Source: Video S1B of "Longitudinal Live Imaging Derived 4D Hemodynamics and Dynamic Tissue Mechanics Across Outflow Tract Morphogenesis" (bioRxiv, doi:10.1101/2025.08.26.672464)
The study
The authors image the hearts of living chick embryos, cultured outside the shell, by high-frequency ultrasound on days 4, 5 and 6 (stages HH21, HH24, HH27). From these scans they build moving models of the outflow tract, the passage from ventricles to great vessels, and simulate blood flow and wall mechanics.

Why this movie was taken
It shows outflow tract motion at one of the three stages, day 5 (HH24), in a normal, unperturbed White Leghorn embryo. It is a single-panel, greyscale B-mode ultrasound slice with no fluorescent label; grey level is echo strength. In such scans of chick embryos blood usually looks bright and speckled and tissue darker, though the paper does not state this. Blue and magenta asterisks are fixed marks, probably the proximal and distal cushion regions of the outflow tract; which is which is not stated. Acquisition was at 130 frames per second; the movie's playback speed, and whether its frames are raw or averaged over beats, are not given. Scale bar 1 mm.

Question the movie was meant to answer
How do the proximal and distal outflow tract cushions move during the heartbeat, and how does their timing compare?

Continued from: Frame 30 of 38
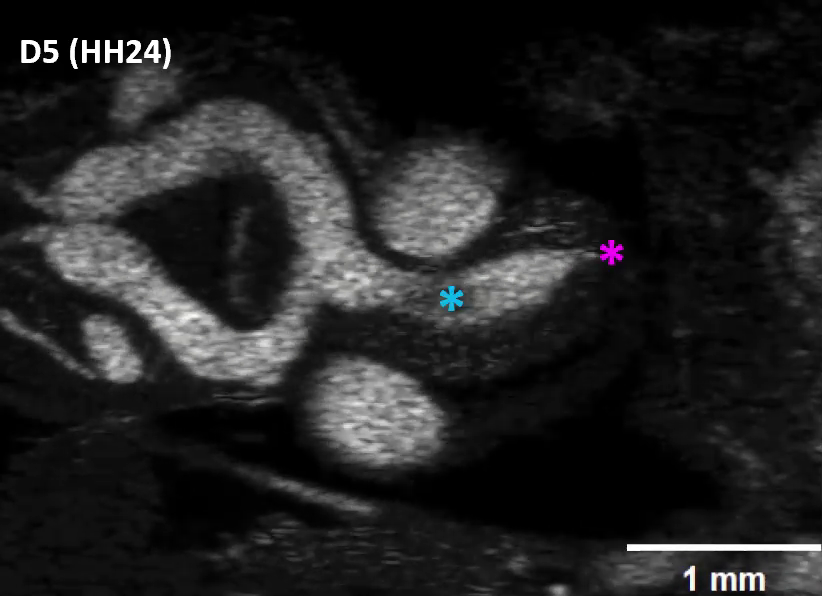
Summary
At HH24 the chick outflow tract works as a valve without leaflets: ventricular pressure parts soft cushions, which meet again as the myocardial sleeve contracts or recoils. This reading takes bright speckle as blood; blue marks the distal and magenta the proximal cushions, as in the study's own flow model. No clock is shown, so times are frame numbers.

Frames 1 to 11 are one held image. From frame 22 the movie replays earlier moments with identical blood speckle (12 and 22, 14 and 23, 15 and 24, 16 and 25, 19 and 28, 20 and 30), so these repeats are not extra beats. About ten different moments remain. Ordered by atrial filling, they fit one continuous beat: 12, 26, 17, 14, 19, 15, 29, 16, 20, 1. Along it the atria empty, then refill steadily through ejection, while the blood-filled tract area rises from about 0.11 to 0.51 mm² and falls again.

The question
Largely answered for order, not for timing. In that sequence the proximal lumen narrows and closes first while the distal one is wide open (29, 16); the distal neck then thins and seals (20, 1, 12); the proximal channel fills while the distal cushions are still sealed (26, 17); last, the distal cushions part (14). The two regions are therefore out of step in both closing and opening, and the study reports the same order: proximal closing, distal closing, proximal opening, distal opening. HH18 hearts also close from proximal to distal (PMC3402486).

The delays cannot be measured. An HH25 beat lasts roughly 0.46 to 0.50 s (PMC6889516), about 60 acquired images at this study's rate, of which the movie keeps about ten at uneven spacing. The order rests on atrial filling and on what is probably one recorded beat. The tract also bends under fixed marks, so tissue sliding through the plane could mimic part of the proximal closure, especially as a thin proximal streak reappears at frame 20.

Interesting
1. A blood pocket stays in the mid-tract when both ends are narrow (frames 1, 12, 20). The proximal and distal cushions may act as two separate seals rather than one emptying wave. Confidence is moderate that the pocket exists, low that it is trapped. Gated 4D lumen volumes with Doppler would test this.

2. The tract opens unevenly: the distal lumen bulges away from the nearer atrium early in ejection (14, 19), while a proximal cushion wedge yields only later (15, then 29), when the lumen nearest the ventricle is already narrowing. The cushions or sleeve may differ in compliance, or slice angle may explain it. Confidence is low to moderate. 3D strain maps, micropipette aspiration and matrix staining could distinguish these.

3. The arch arteries hardly change calibre while the tract's blood area changes more than fourfold. The tract may buffer the pulse, or the arches may be stiffer or drain quickly. Confidence is moderate for calibre, low for buffering. Simultaneous pressure, diameter and flow recordings at both sites would test it.

